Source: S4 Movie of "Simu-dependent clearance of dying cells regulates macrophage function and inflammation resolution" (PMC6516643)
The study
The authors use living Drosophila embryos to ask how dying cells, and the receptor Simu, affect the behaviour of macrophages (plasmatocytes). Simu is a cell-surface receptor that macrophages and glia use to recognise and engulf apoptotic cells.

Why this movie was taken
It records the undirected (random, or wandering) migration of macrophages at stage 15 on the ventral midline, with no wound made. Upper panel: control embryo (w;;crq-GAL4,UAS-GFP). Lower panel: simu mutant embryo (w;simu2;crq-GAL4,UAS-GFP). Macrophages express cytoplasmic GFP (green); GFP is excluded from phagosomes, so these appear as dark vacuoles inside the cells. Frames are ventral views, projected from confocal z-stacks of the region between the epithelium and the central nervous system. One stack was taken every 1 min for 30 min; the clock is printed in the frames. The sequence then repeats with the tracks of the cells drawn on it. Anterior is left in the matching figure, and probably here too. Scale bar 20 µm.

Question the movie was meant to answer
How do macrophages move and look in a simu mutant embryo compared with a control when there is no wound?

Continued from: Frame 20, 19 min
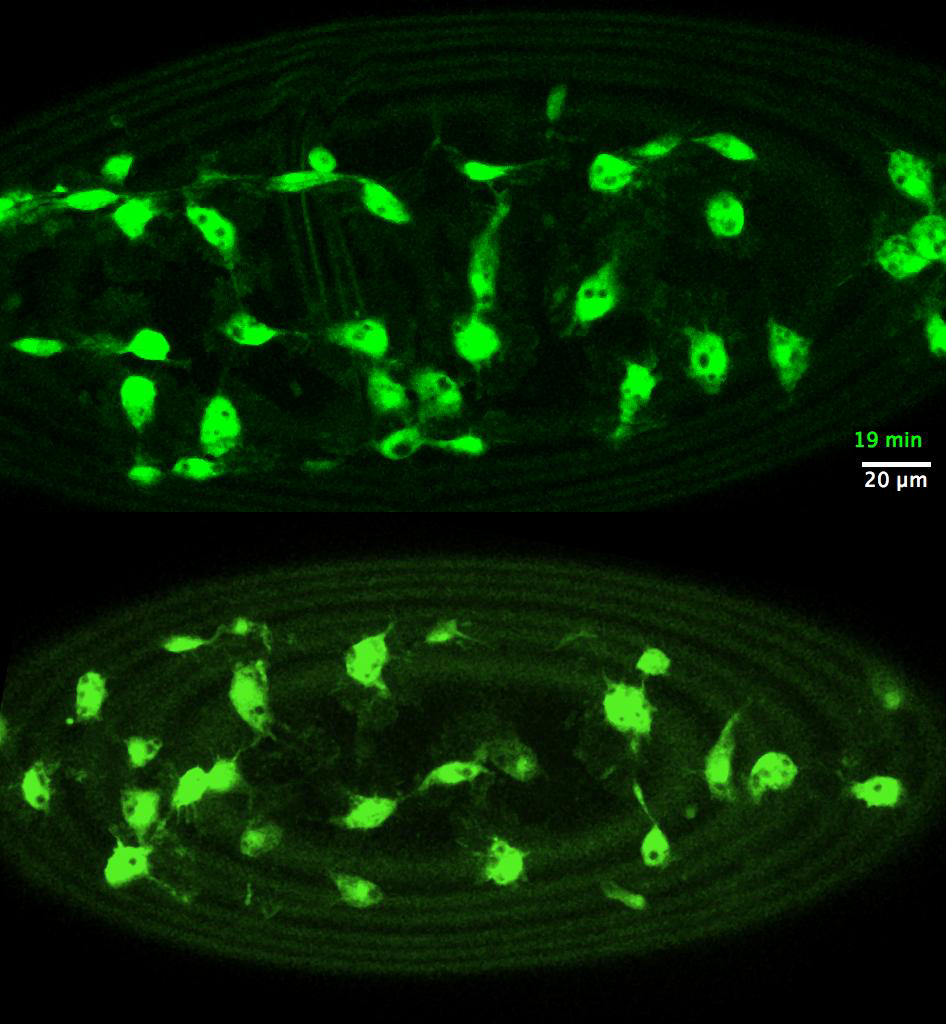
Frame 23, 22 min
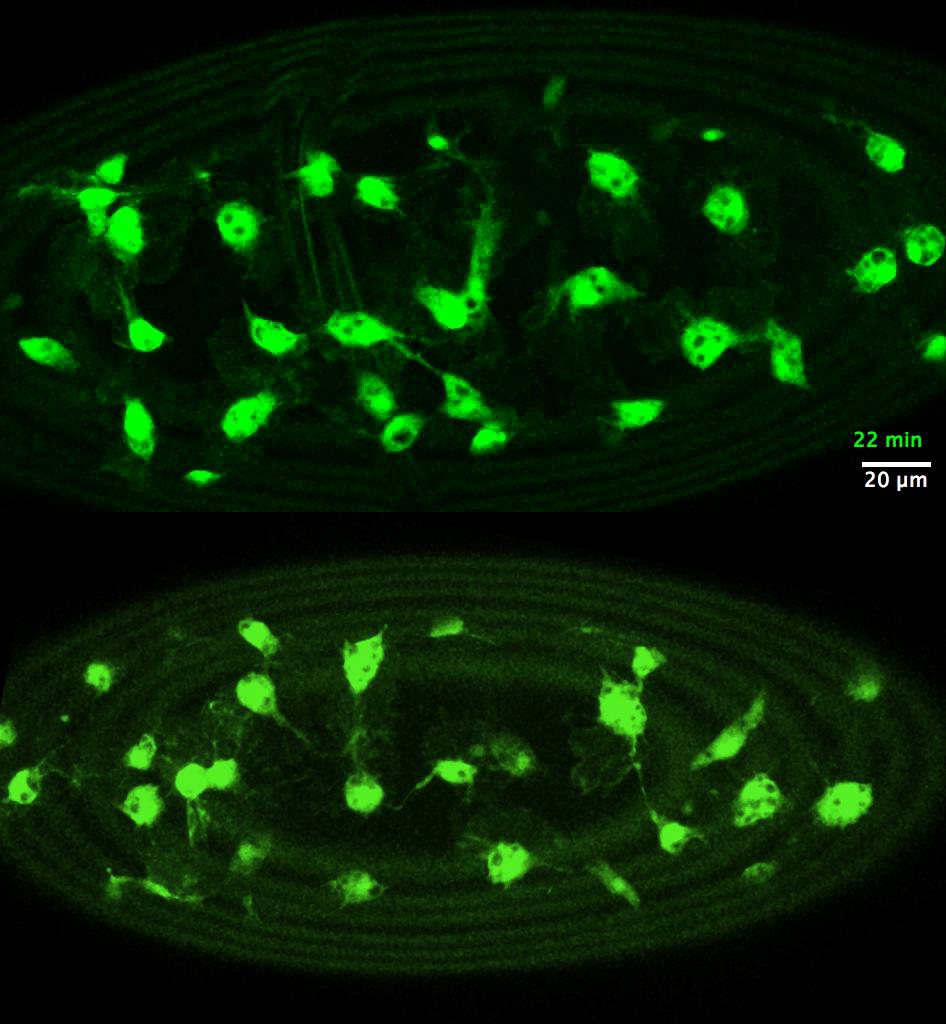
Control macrophages break contact in a recognisable sequence. Two midline neighbours first meet through a broad lamella, which narrows to a thin strand within two minutes as the phagosome-bearing partner moves about 7 µm away. A strand between a lateral-row cell and a midline cell thickens and then parts. The lateral cell rounds up roughly 6 µm from its start, and the other keeps a pointed stub, perhaps because adhesion outlasted the first pull apart. Both lateral chains also lose links, so the row contacts are temporary. Two posterior midline cells, however, become newly bridged. As the pale tissue behind them leaves the imaged depth, flat lamellae show up well beyond the cell bodies, so macrophages whose bodies look separate may still be touching.

Some *simu* macrophages now travel clearly: the most posterior midline cell and its vacuole-filled neighbour each shift about 9–10 µm, and another posterior cell stretches and moves about 7 µm. An anterior cell flattens and thins laterally, probably leaving the imaged depth. A continuous thread again joins the posterior pair, and it lengthens as the lower cell moves about 6 µm, which argues against a rigid tether. Anterior and central cells still mostly round up or reshape. No new uptake is clear.

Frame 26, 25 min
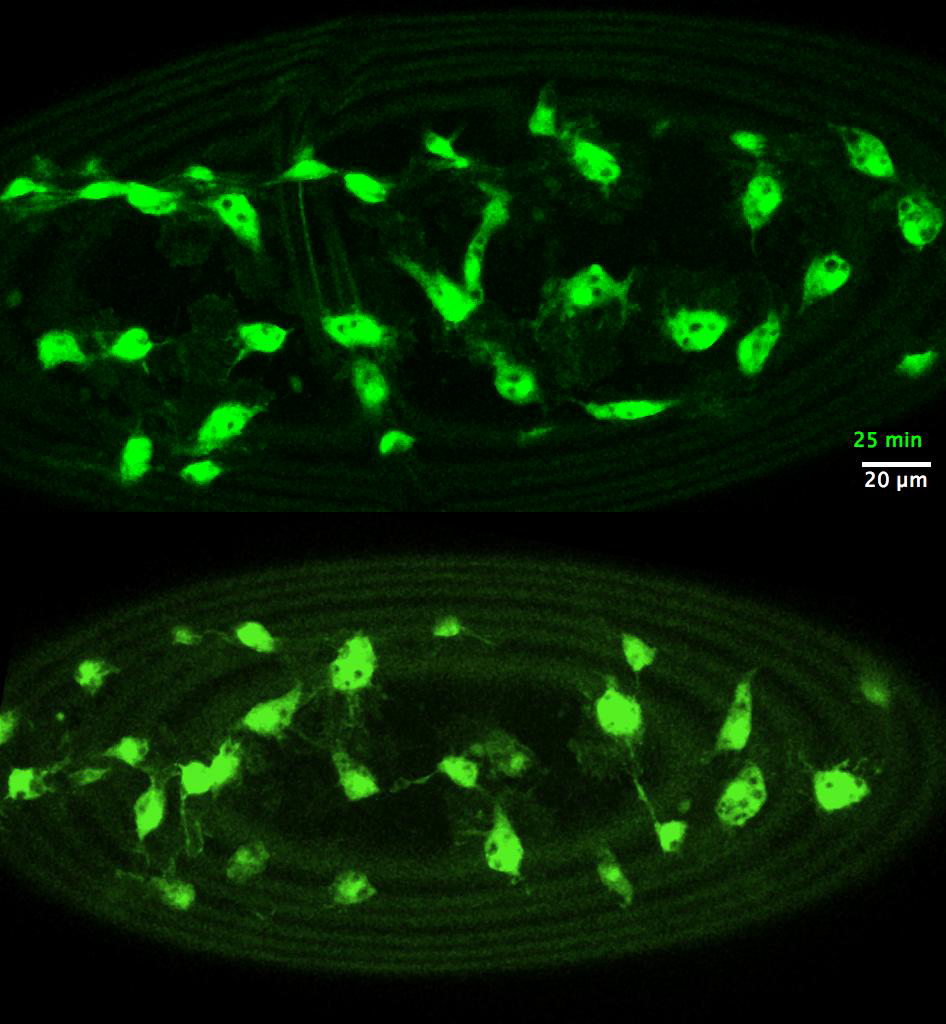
Control macrophages resolve a lingering contact by breaking it. The strand from a midline cell to its posterior neighbour beads and breaks within a minute, leaving a small GFP-positive fragment. The neighbour then crawls about 16 µm posteriorly with its phagosomes while the midline cell stays put, so contact release can favour just one partner. A posterior pair also parts, one member travelling about 14 µm anteriorly. Against simple repulsion, an anterior clump unpacks into an end-to-end chain along the lateral row, probably along a shared track or adhesive path. The large-vacuole cell shrinks to a crescent, more likely slipping out of the imaged depth than losing its cargo.

*simu* macrophages again reshape more than they travel. A thin lateral cell gathers into a compact body, and a central vacuole-bearing cell tapers toward a midline neighbour. Most bodies shift about 2–6 µm, though one anterior cell elongates and moves about 9 µm. The posterior strand persists, its lower cell almost still, so tethering remains unresolved. No new uptake is clear.

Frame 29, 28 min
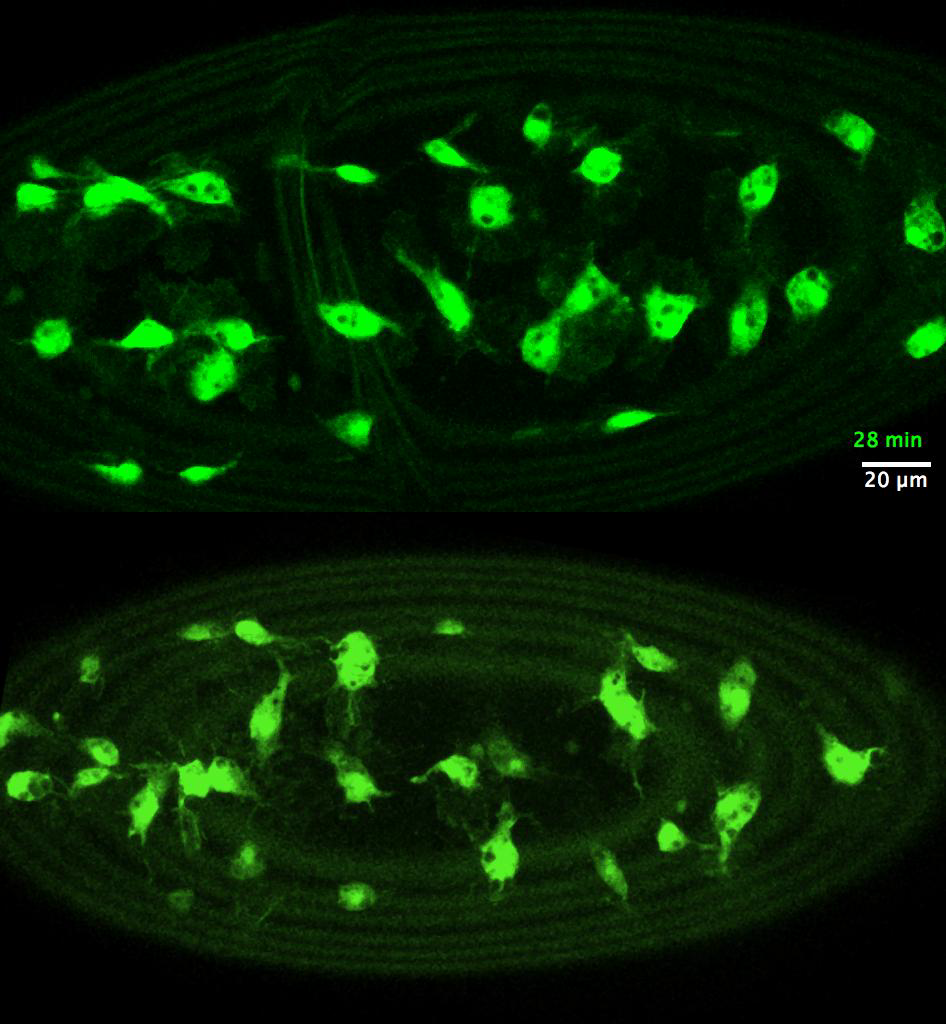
Control macrophages keep switching between release and attraction. A phagosome-bearing cell stretched against a midline neighbour lets go, then pulls in its tail and rounds up about 11 µm away. A fine strand briefly trails behind it, probably a retraction fibre, while its partner hardly moves. It then touches a lateral-row cell, and that link is gone within a minute. Other cells converge: a lateral cell rounds up, meets processes from a midline cell, then crawls about 14 µm to join it, and farther posteriorly a phagosome-laden cell crawls a similar distance to press against a broadly spread midline macrophage. The chain along the lateral row also breaks and bunches anteriorly, so any shared track guides cells only transiently.

In *simu*, the posterior strand parts, leaving a stub on the upper cell, which elongates. The lower cell barely shifts and is instead joined by a process from its vacuole-filled neighbour. Its tension cannot be judged: in dispersing macrophages recoil after separation lasts only about 20 s (PMC4398973), shorter than the gap between frames. The most posterior midline cell travels about 8 µm and ends with a hooked process at its edge. Most others still mainly reshape, and no new uptake is clear.

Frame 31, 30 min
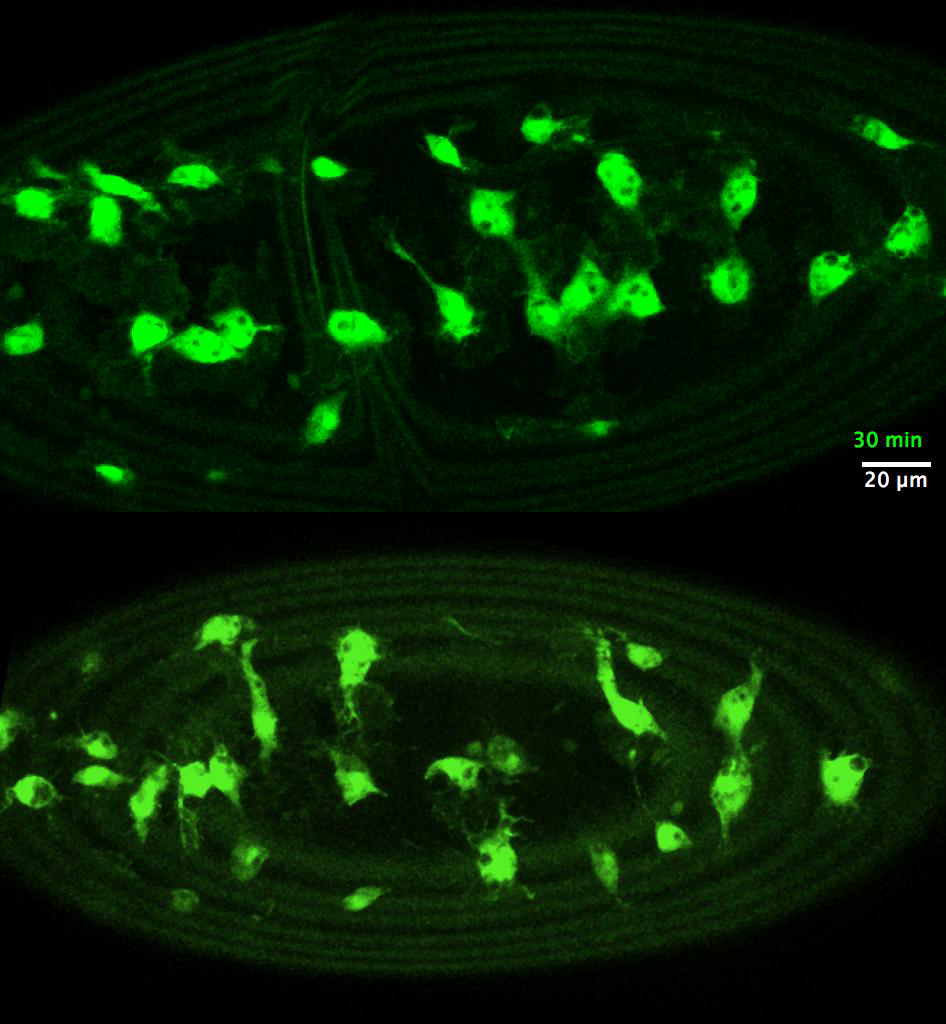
A *simu* macrophage gives the movie's best candidate for a new uptake. The hooked process on the most posterior cell closes within a minute into a thin-walled ring at the cell edge, and by the next minute a GFP-excluding vacuole about 4–5 µm across sits just inside the margin. That is the order expected of a phagocytic cup closing around an unlabelled target, so some engulfment probably continues without Simu, though fluid uptake or rotation of an old phagosome could look similar.

Other *simu* contacts end in withdrawal or reconnect. A lateral cell meets an elongated neighbour's process, then compacts away from it. The strand that had parted spans the gap to the small posterior cell again, then beads and comes away at the upper cell. Its vacuole-filled neighbour detaches and moves about 6 µm to meet another cell.

Control macrophages are mostly converging, so contact does not automatically send them apart. A posterior lateral-row cell lengthens a process toward a midline macrophage; the process then shortens, and the midline cell rounds up about 12 µm closer over the two minutes, perhaps drawn along a brief contact. Another midline cell crawls about 9 µm to press against a pair, and an anterior one slides in between two neighbours. Against this, one cell leaves the anterior lateral clump toward the midline. Several control bodies move 8–12 µm in these two minutes, while *simu* bodies move about 6 µm at most.

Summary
Embryonic macrophages patrol between the ventral epithelium and nerve cord, crawling on actin-rich lamellae and eating dying cells. Without a wound they wander with no common heading. At 0 min control cells already formed a midline row and two lateral rows, and many held phagosomes. Over 30 min they exchanged neighbours. Crowded midline cells came apart (3–11 min), cells moved along their own long processes (8 and 17 min), and partners separated along different axes (19 min). Strands between cells thinned and broke (22–28 min). Separation fits the contact repulsion known from other work, but lateral-row cells also formed end-to-end chains (17 min) and midline cells converged (28–30 min). Phagosome-laden cells often crawled 7–16 µm within a few minutes, so cargo did not prevent movement.

*simu* macrophages had also reached the ventral side. They kept ruffling and extending processes, yet many central cells stayed near their starting places. Posterior cells moved more, about 8–10 µm at 22–28 min, and one probably engulfed something at 28–30 min.

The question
In this pair of embryos, *simu* macrophages look polarised, protrusive and vacuolated but move more slowly. The tracks drawn on the repeat of the movie give a mean of about 2.5 µm/min in the control (30 cells) and 1.4 µm/min in *simu* (34 cells), taking one scale for both panels. The typical farthest excursion is about 20 against 12 µm. Cell area still occupied three minutes later, measured without tracks, is 43% against 61%. Net displacement differs little (medians about 12 and 10 µm), because control cells roam and turn back; slowness shows in path and range, not in where cells end. Faint specks in the posterior half drift anteriorly by about 12 µm in the control and 9 µm in *simu*, so tissue movement probably carries some cells, but at 0.3–0.4 µm/min it cannot explain the gap.

This is one embryo per genotype, with cells moving in depth. Uneaten corpses are unlabelled, so this movie cannot show what slows the cells. In a companion movie, *simu* macrophages are also slow to leave their positions and are nearer to control when apoptosis is abolished, which points to dying cells as the cause. In other embryos overloaded with dying cells, slowing does not track with the number of vacuoles (PMC7428013), so corpses may slow macrophages without being eaten.

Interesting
1. A posterior *simu* macrophage hooks a process, closes it into a ring and ends with a 4–5 µm vacuole inside its edge (28–30 min). It is probably engulfment by a Simu-independent receptor, perhaps Draper. Confidence is moderate, since the target is unlabelled. Imaging a caspase reporter together with macrophages at higher rate would test it.

2. One lateral *simu* macrophage hardly moves for 30 min (about 4 µm net) while repeatedly probing toward the midline. The faint rounded outline beside its process contains GFP above background, so it is more likely a lamella than a corpse. An uncleared corpse below it could still hold the cell. Corpse labelling, or *simu* embryos lacking apoptosis, would test this.

3. Strands between macrophages bead, vanish, thicken again, break and re-form, in *simu* especially. They may be adhesive remnants or retraction fibres. Their tension is unknown, because recoil after macrophages separate lasts only about 20 s (PMC4398973), less than one frame interval. Laser cutting with fast imaging would test it.

4. Control contacts end in either separation or chains and clustering. In earlier work, repulsion needed the lamellae of two moving cells to meet, and failed when a cell touched another's rear or a static partner (PMC4398973). The same rule may explain the mixture here. Scoring many contacts by type with actin, microtubule and laminin markers would test this.

